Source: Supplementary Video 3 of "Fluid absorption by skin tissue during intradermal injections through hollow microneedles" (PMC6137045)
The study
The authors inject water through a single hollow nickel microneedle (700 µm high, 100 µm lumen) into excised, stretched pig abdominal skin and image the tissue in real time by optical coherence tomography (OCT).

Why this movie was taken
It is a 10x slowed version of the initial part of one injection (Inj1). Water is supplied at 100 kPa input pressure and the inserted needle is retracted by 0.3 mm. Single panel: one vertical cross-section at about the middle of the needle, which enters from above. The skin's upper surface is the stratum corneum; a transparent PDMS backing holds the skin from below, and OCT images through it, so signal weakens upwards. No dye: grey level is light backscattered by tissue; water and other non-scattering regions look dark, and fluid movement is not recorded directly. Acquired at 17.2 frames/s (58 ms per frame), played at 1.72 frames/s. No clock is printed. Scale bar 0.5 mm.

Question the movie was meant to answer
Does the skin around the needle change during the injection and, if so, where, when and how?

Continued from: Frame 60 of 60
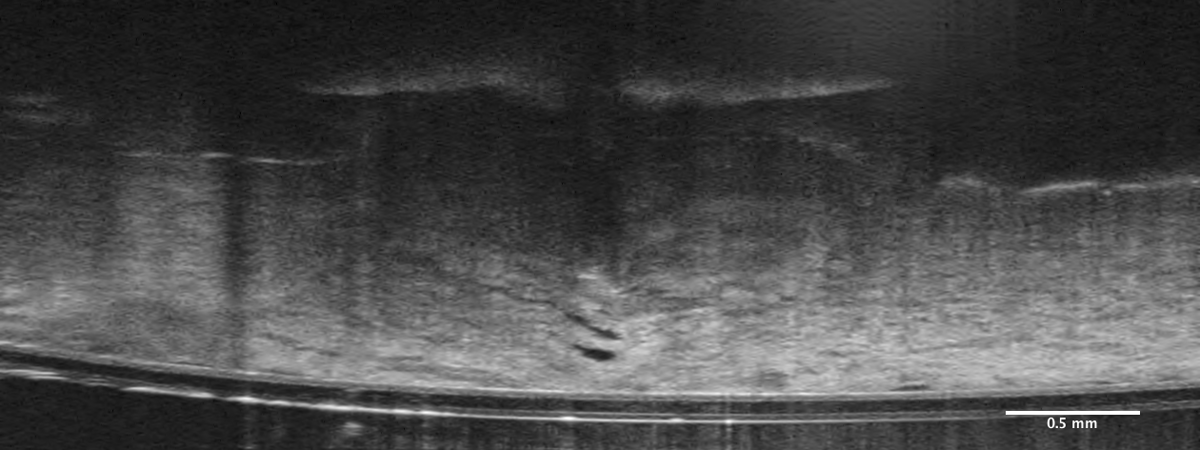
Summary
Dermis is a dense collagen and elastic network that resists flow, so injected water must seep between fibres or push them apart. The needle first pressed this network to within about 0.1 mm of the PDMS, and the tissue stayed still for about 0.25 s. At 0.29–0.35 s the needle rose by nearly 0.3 mm; the dermis recoiled over more than a millimetre on each side, and small dark spaces opened around the tip within one frame. By about 0.9 s most had faded, leaving an oblique cleft about 0.2 mm below the tip. A lateral cleft was widest near 1.3 s and then narrowed, while a deeper slit appeared by 1.5–1.6 s and reached about 0.15 mm long near 2.7 s. Tissue below the clefts thickened as the layer between them and the tip was squeezed. After retraction the skin surface rose about 0.16–0.18 mm at 0.5–0.9 mm from the shaft and about 0.08 mm at 1.1 mm, while the PDMS side stayed flat. By 3.2–3.5 s movement was slow but not over. Water under pressure probably parted the fibres, with elastic rebound contributing.

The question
Yes, the skin changes, first around the tip and then farther from it. Frames 1–5 show no visible change. Nearly the whole skin thickness rearranges in frame 6, many small spaces open in frame 7, and the opening concentrates into one cleft by frame 16. Frames 16–24 add a lateral cleft and frames 27–48 a deeper one. By frames 40–60 the dermis near the tip is almost stationary, while weakly imaged upper tissue and a thin V-shaped band below and beside it still change. The surface swells toward its free side, fastest in the first half second, and still creeps upward at the end.

The movie clearly answers where and when structure changed, but only partly how. New slits long after the needle stopped favour water pressure over suction, but fluid is not imaged, rebound may continue, and one section misses connections. Absorbed volume and continuing flow remain unknown.

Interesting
First, the plane of separation moves away from the needle. A slit opens beneath an existing one twice (frames 11 and 27–32), tissue above is pressed toward the tip, and older openings shrink as the newest grows. Loosened, wetter dermis may simply pass pressure on to the next intact layer; skin's hydraulic conductivity is known to vary non-linearly with hydration [PMC12459406]. In the study's second injection the first cavity under the tip also closed within about 0.5 s. The displacement is clear, the water content of each layer is not; a dyed injection sectioned at set times, plus retraction without water, would test this and separate swelling from rebound.

Second, the junction between the lateral and deep clefts closes and opens: joined briefly near frames 19 and 39, then from about frame 46 for more than half a second. It may act as a pressure-dependent gate in loosened fibres, although movement through the section is equally plausible. Flow and pressure recording with volumetric OCT, while stepping the input pressure, could separate these.

Third, the image of the needle base drifts up by about 0.05 mm after retraction although the tip stays put. OCT measures optical path, so swollen tissue replacing the air gap under the base would produce this and give an independent sign of swelling. I am least sure here, because the base could flex; repeating with a water-filled gap would remove the optical effect.

